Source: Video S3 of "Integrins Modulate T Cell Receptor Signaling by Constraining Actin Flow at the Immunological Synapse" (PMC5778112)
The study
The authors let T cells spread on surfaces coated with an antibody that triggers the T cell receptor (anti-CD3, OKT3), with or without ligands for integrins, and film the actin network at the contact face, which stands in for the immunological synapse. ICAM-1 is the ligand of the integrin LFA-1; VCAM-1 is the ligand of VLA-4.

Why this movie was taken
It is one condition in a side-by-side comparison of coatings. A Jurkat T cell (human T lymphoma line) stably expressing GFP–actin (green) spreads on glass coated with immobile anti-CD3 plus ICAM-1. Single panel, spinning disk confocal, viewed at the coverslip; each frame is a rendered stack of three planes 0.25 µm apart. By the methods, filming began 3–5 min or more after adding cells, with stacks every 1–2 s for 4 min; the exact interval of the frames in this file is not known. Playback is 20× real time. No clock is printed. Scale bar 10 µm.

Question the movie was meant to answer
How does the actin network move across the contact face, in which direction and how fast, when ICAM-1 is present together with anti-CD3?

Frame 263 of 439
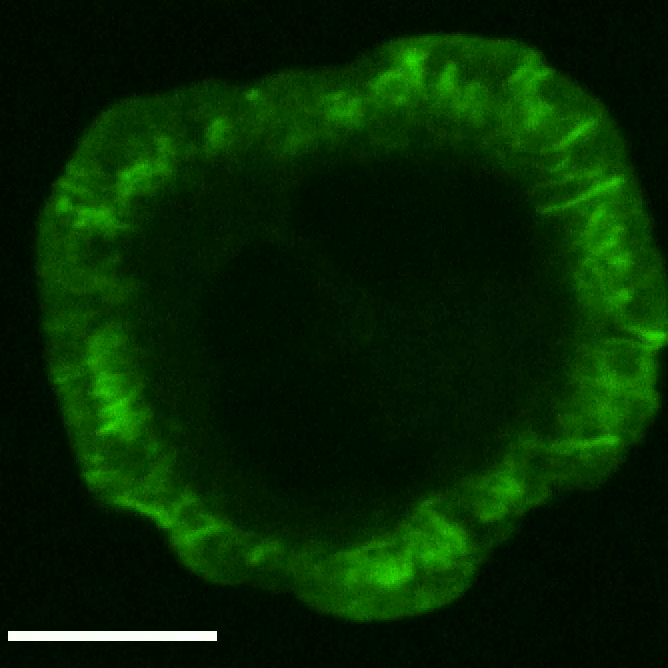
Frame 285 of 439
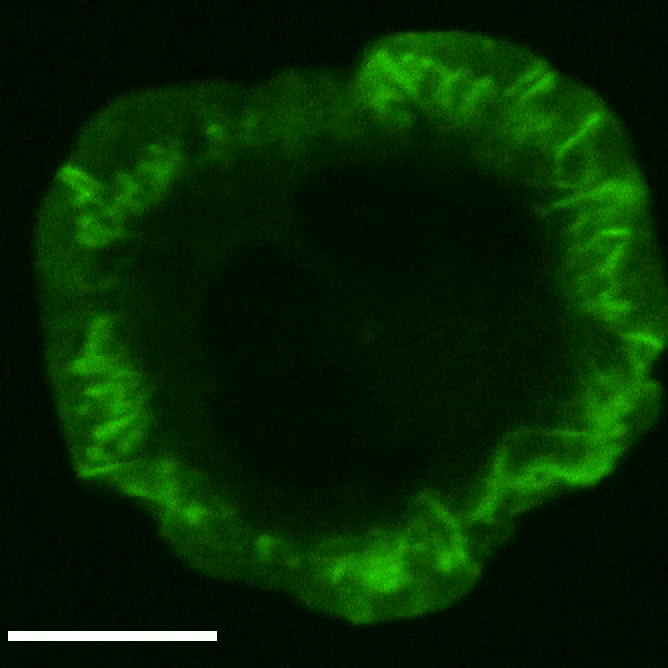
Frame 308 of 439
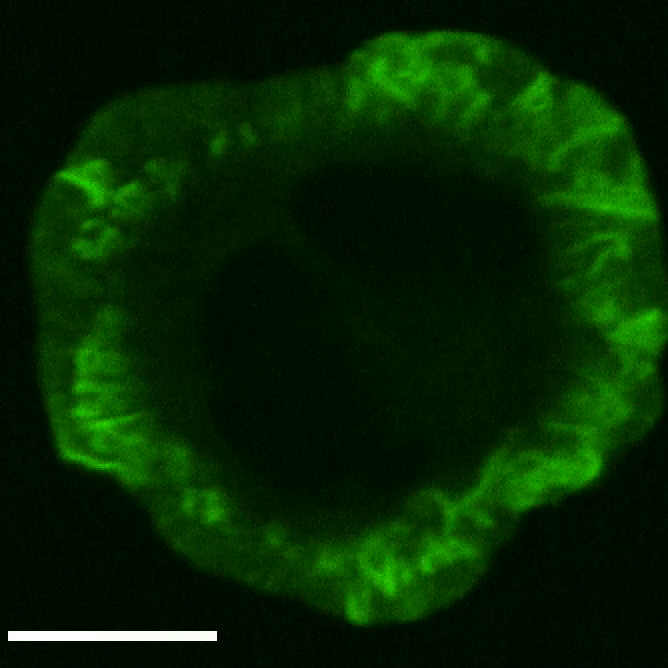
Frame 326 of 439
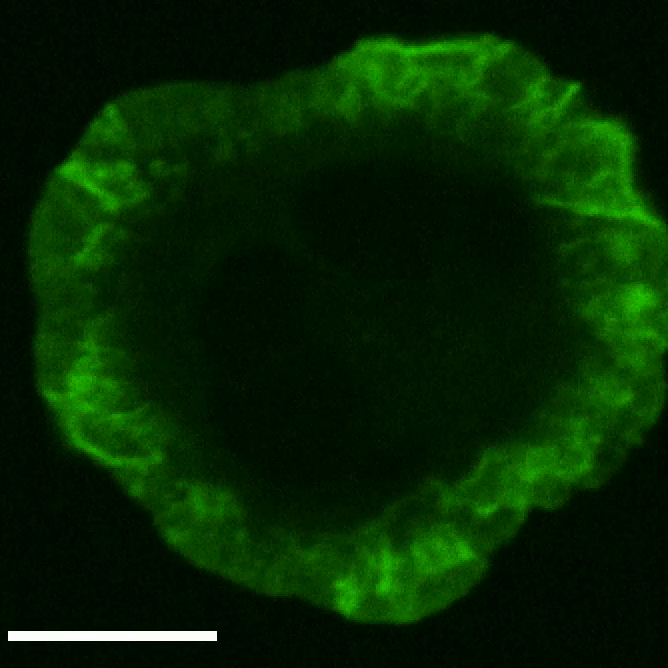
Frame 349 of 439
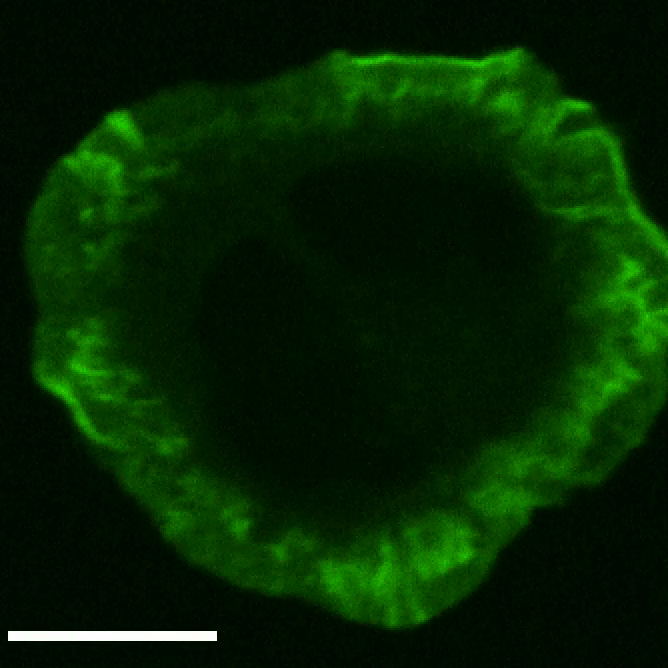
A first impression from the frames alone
A long actin bundle seems pinned at its inner end while its outer tip slides along the margin. Seen: from about 263 to 349 the inner end stays within roughly 1 µm, both in depth and along the band. The outer end shifts by about 2 µm along the margin and the tilt of the bundle reverses. At the measured flow of about 27 nm per frame, actin at the inner end should have moved over 2 µm in this time. The notes treat the steady inner end as a disassembly front. A front fixes depth but does not explain why the end also stays put along the band. Inference: a deep anchor (an adhesion, a microtubule or centrosomal link, or a fold root) could hold the end while the edge end slides. This is the reverse of the edge-foothold picture. Caution: near 285–301 the bundle widens into a wedge, so the later bundle may be a new one formed along the wedge's lower border.

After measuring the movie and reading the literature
Bundle's "pinned" inner end is not pinned
In one event in one cell, an actin bundle that seemed fixed at its inner end kept flowing inward through that end, and a neighbouring strand drifted in and took its place there.

The first reader saw a long actin bundle whose inner end seemed pinned while its outer tip slid along the margin. What cannot be tested here comes first: there is one event in one cell, no adhesion or microtubule marker, and I did not score this event in other movies.

The positions are right. The brightest inner strand stays within 0.7 µm along the band over frames 251-347, while the outer tip moves about 2.5 µm by frame 315 and the tilt reverses. Drift, repeated frames and bleaching do not explain it.

The pinning is not right. Actin at the inner end moves inward at 29 nm per frame before the handover, 33 through it and 23 after, in 30 of 30 tracked frame pairs. Line kymographs agree in three of four innermost windows; the fourth, 303-327, is undetermined and its best value was outward. Both methods passed injected-motion controls. Across the cell only 8 of 242 inner patches were nearly still, against 9 of 246 near the edge, so still inner ends are not a feature of this cell. Slow sideways drift is also ordinary here.

Nor is it clearly one bundle. A second strand, 1.2 µm up the flank at frame 261, drifts down and closes the gap by about 298. The lower strand dominates near the tip at 293 and the upper at 299, and one strand is left from 305. The outer half spreads into a wedge and a new ridge forms on its lower border. The wedge is continuous, so shared filaments remain possible.

Two of my own ideas failed. I first thought strands drifted in from both sides; 2D tracking shows that the lower strand mainly slides inward, and only the upper one moves sideways (16 nm per frame). And joining is not clearly commoner than splitting in this cell: 15 against 8 at one depth, but 7 against 8 and 19 against 18 at the neighbouring depths.

The best account is modest: ordinary inward flow, with one strand replacing another at one place. Why the upper strand drifted, and what sets the inner end's depth, are untested. A weak sideways guide is not excluded.

The source paper measures radial flow only, in the passages and figures I looked at. Sideways drift, fusion and reorientation of bundles in flowing actin are known in fibroblasts (PMC7296148). What is left as new is a single T cell example.

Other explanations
1. Firm deep anchor at the inner end (adhesion, microtubule, centrosome), about 3%. For: the end stays within 0.7 µm along the band. Against: actin moves through it at 23-33 nm/frame; the strand there is replaced; inner patches are no more often still (8 of 242) than outer ones (9 of 246). No marker tests it directly.

2. A sideways-only guide that lets actin slip, about 5%. For: sideways drift of the bundle was only 4 nm/frame. Against: the cell-wide median is 8 at this depth, so this needs no guide. Not excluded.

3. One bundle swinging, no handover, about 9%. For: the wedge stays connected, 278-309. Against: the prominence swap, with strands 0.4 µm apart at 298, and no single ridge in the wedge at 300-302.

4. Fold or ruffle root, about 3%. For: a bright bent edge forms. Against: it appears after 325, once the tilt has reversed. The rendered three-plane stack cannot settle it.

5. Stage drift, duplicate frames or bleaching: excluded as the cause.

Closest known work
Nearest: PMC7296148 (opened, passages), bundle dynamics in fibroblasts. Same: bundles embedded in inward-flowing lamellipodium drift sideways, collide, fuse and change angle, explained by the moving network. Differs: fibroblasts on fibronectin, mostly short filopodia, zipper fusion described as starting at tips; here the takeover is seen at the inner half. Left as new: only one example in a T cell contact face.

PMC5560663 (opened, passages): T cell synapse; linear filaments cross the outer zone and become arcs. No sideways merging of radial bundles in the passages read.

PMC6624021 (opened, passages): Jurkat synapse; two actin networks in inward flow, condensates not bundles.

PMC4714978 (abstract only): arcs fuse laterally during centripetal flow in non-muscle cells.

PMC8553091 (abstract only): model of lamellipodial flow that makes arcs and microspikes.

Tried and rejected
Two-sided convergence of strands: rejected by 2D tracking. General joining of strands: not supported; joinings exceed time-reversed splits at one depth (15 against 8, depth 0.2) and not at 0.15 or 0.3, and only slightly at 0.5 (28 against 22). A first, stricter joining count gave 1 of 254 at depth 0.2 and 0 of 275 at 0.35; it was not shown to detect the known event, so it is not used. Automatic tip finder: often jumped to the search border. First polar strips included the scale bar. Upper-strand tracker at x=560 lost its strand. Line-kymograph flow in the outer half of the first bundle was inconsistent, -58 to +25 nm/frame. No nm/s is given, because the frame interval is unknown.

